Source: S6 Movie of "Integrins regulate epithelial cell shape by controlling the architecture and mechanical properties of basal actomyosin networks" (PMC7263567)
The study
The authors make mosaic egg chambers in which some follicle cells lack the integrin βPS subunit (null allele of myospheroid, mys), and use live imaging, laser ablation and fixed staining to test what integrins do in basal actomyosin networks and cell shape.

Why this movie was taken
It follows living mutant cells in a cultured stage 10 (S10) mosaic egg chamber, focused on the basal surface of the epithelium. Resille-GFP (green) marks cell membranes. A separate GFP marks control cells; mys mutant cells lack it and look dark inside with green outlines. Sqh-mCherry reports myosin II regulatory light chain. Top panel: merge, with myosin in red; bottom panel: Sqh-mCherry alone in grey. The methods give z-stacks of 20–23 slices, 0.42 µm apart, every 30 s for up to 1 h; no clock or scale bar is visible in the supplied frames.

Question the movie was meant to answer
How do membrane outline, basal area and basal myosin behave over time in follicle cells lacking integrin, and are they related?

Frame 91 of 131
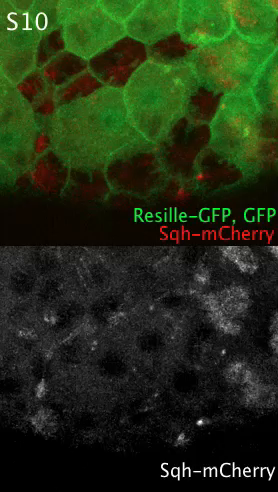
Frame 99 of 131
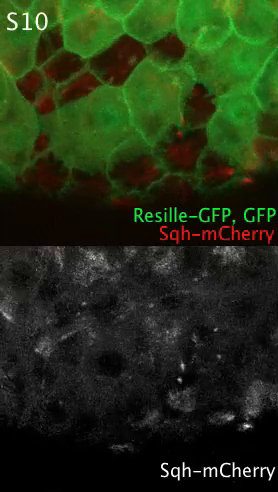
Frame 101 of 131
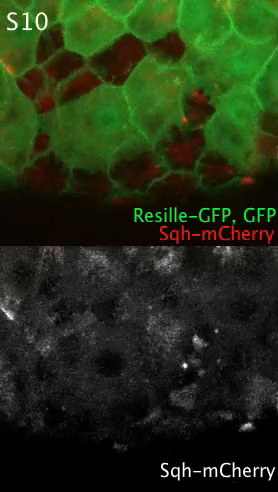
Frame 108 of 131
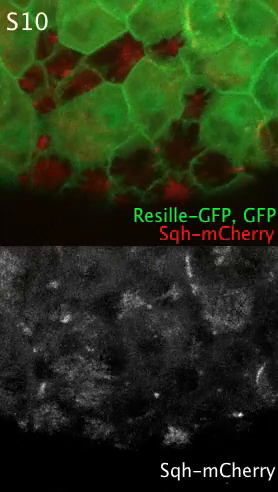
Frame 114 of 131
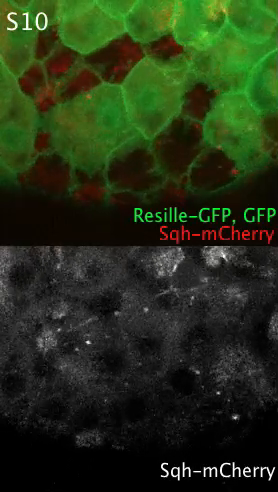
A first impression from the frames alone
Linear edge myosin appears late in control cells, and one control basal outline becomes compact and disordered. Seen: in the early sampled frames, control myosin is mainly medial meshworks and parallel fibres. From about frame 101, narrow bright Sqh-mCherry lines follow control outlines (frames 101, 107-108, 111, 114-118, 122, 130). One line borders the control at the chain's end and bends toward the farthest mutant's corner between frames 107 and 111. A curved line also lies along another control's edge. Over the same period, the Resille-GFP/GFP signal around the chain-end control becomes bright, jagged and overlapping. From frame 114 its outline is hard to trace as a simple polygon. The notes treat controls as non-constricting medial pulsers and do not explain this. Inference: a control whose adhesion fails or that is being overridden by neighbours could recruit cortical myosin and narrow basally. The onset of extrusion, control cells sliding over one another, or a later-stage shift to junctional myosin are alternatives. A more apical optical plane could also show lateral cortex, but medial meshworks remain in nearby cells.

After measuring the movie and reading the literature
One cell's lower edge retracts, then spreads again
In one normal cell beside integrin-lacking cells, the lower edge pulled in twice late in the movie with the motor protein myosin bright on that edge, and both times it spread back out, so the cell was not steadily shrinking or being pushed out.

What can be claimed is small: one control cell, two events, one movie. Whether the integrin-null clone causes them could not be tested, because no z-stack, no wild-type myosin movie and no control far from a clone is available.

The reported myosin line is real. It appears at frame 103 on the left border of the control above the farthest chain mutant, moves round the corner and lies on the bottom edge at 111, then fades. The paper's S5 Fig shows this same chamber, and its 15 min panel contains the bright arc, unmarked, so movie compression did not create it. Around frames 101-120, edge myosin across the control field is about four times a random-shift null, without more linear myosin overall.

The first reader's picture of a control becoming compact needs changing. The lower edge is nearly still in frames 40-80, retracts at about 84-90, returns, retracts again by 111, and returns, followed by a bright lobed sheet over the neighbour. In frames 80-130 the more retracted the edge, the brighter its myosin (r=0.66-0.79, shift p=0.023). These are neighbouring columns of one edge, so this is one observation. Extrusion would not be expected to reverse twice.

Several results limit the claim. None of nine other surveyed outline segments moved by more than 3 px. Edge myosin without movement occurs elsewhere in this field, and an excess at frames 51-60 precedes the events. With the early frames included, the link disappears at one of three positions, and an earlier velocity test was null. In S4, edge myosin is sometimes above chance but does not build up late. Frames 100 and 115 are out of sequence, and the second 'control' line probably faces a mutant. S9 shows a control narrowing and brightening beside a clone, and S10 does not, but neither shows myosin.

The best description, which is inferred, is a basal margin that loses anchorage, retracts with myosin and re-spreads. Both retractions coincide with pulses of the lower neighbour, yet four earlier pulses did not move the edge, so pushing alone is insufficient. The paper reports controls spreading over mutants, and wild-type follicle cells ruffle and spread in pulses at late S10B. Normal development could therefore explain most of it. The one detail I did not find described is the travelling myosin line on a retracting control outline, seen in one cell. Counting such cycles in controls near and far from clones would settle its worth.

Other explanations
1. Normal stage-10B ruffling and spreading with no effect of the clone: not exclusive of the description above and not separable from a clone effect here. For: a check. Against: that wave is described in posterior cells, position here unknown, and only one cell is affected.
2. Neighbour pushing or pulling: about 20%. For: the lower neighbour's medial myosin peaks near 92 and 110, with the two retractions. Against: four earlier peaks (about 7, 31, 50, 74) gave no comparable movement.
3. Optical plane drift or local tilt: about 12%. For: no z-stacks. Against: 0 of 9 other segments shift; medial meshes and mutant basal projections persist; maximal projection is described for the quantification, though not stated for this movie.
4. Extrusion or failed adhesion: about 8%. Against: it re-spreads after both events.
5. Splice or compression artefact: under 3% for the main line (a check and smooth run); yes for frames 100 and 115.

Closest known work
Nearest opened: PMC11001887 (passages only). Same: follicle cells in late S10B lose strength and polarity of basal pulsing networks, ruffle, then spread in pulses; Rho1 or focal-adhesion inhibition retracts protruded membrane in its simulations. Differs: wild-type posterior wave, no clone. What is left as new: a myosin line that travels round one control cell's basal outline as it retracts; not found in the passages read.
PMC7263567 (source, opened): same egg chamber, shows the arc in S5 Fig B,B'; reports spreading over mutants; does not describe retraction or the line.
PMC5399299 (abstract only): adhesion controls basal junctional Rho1 and medial ROCK/myosin; no edge line in the opening.
PMC5705165 (abstract only): model in which myosin contraction retracts a lamellipodial boundary; not tissue.

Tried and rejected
Elongated-blob detector: too noisy, calls lines in early frames throughout. Unconstrained edge trace: jumps at 83 and 85; replaced, but that trace still switches edges at x=190, so x=190 was not used in a check. Velocity-myosin correlation: null. General rise in linear myosin: not found. Late edge-myosin rise in S4: not found. Field-wide retraction of control borders: not found, 0 of 9 other segments. S9 bright-area count: contaminated by label and arrow, not used. Steady narrowing and extrusion: not supported.

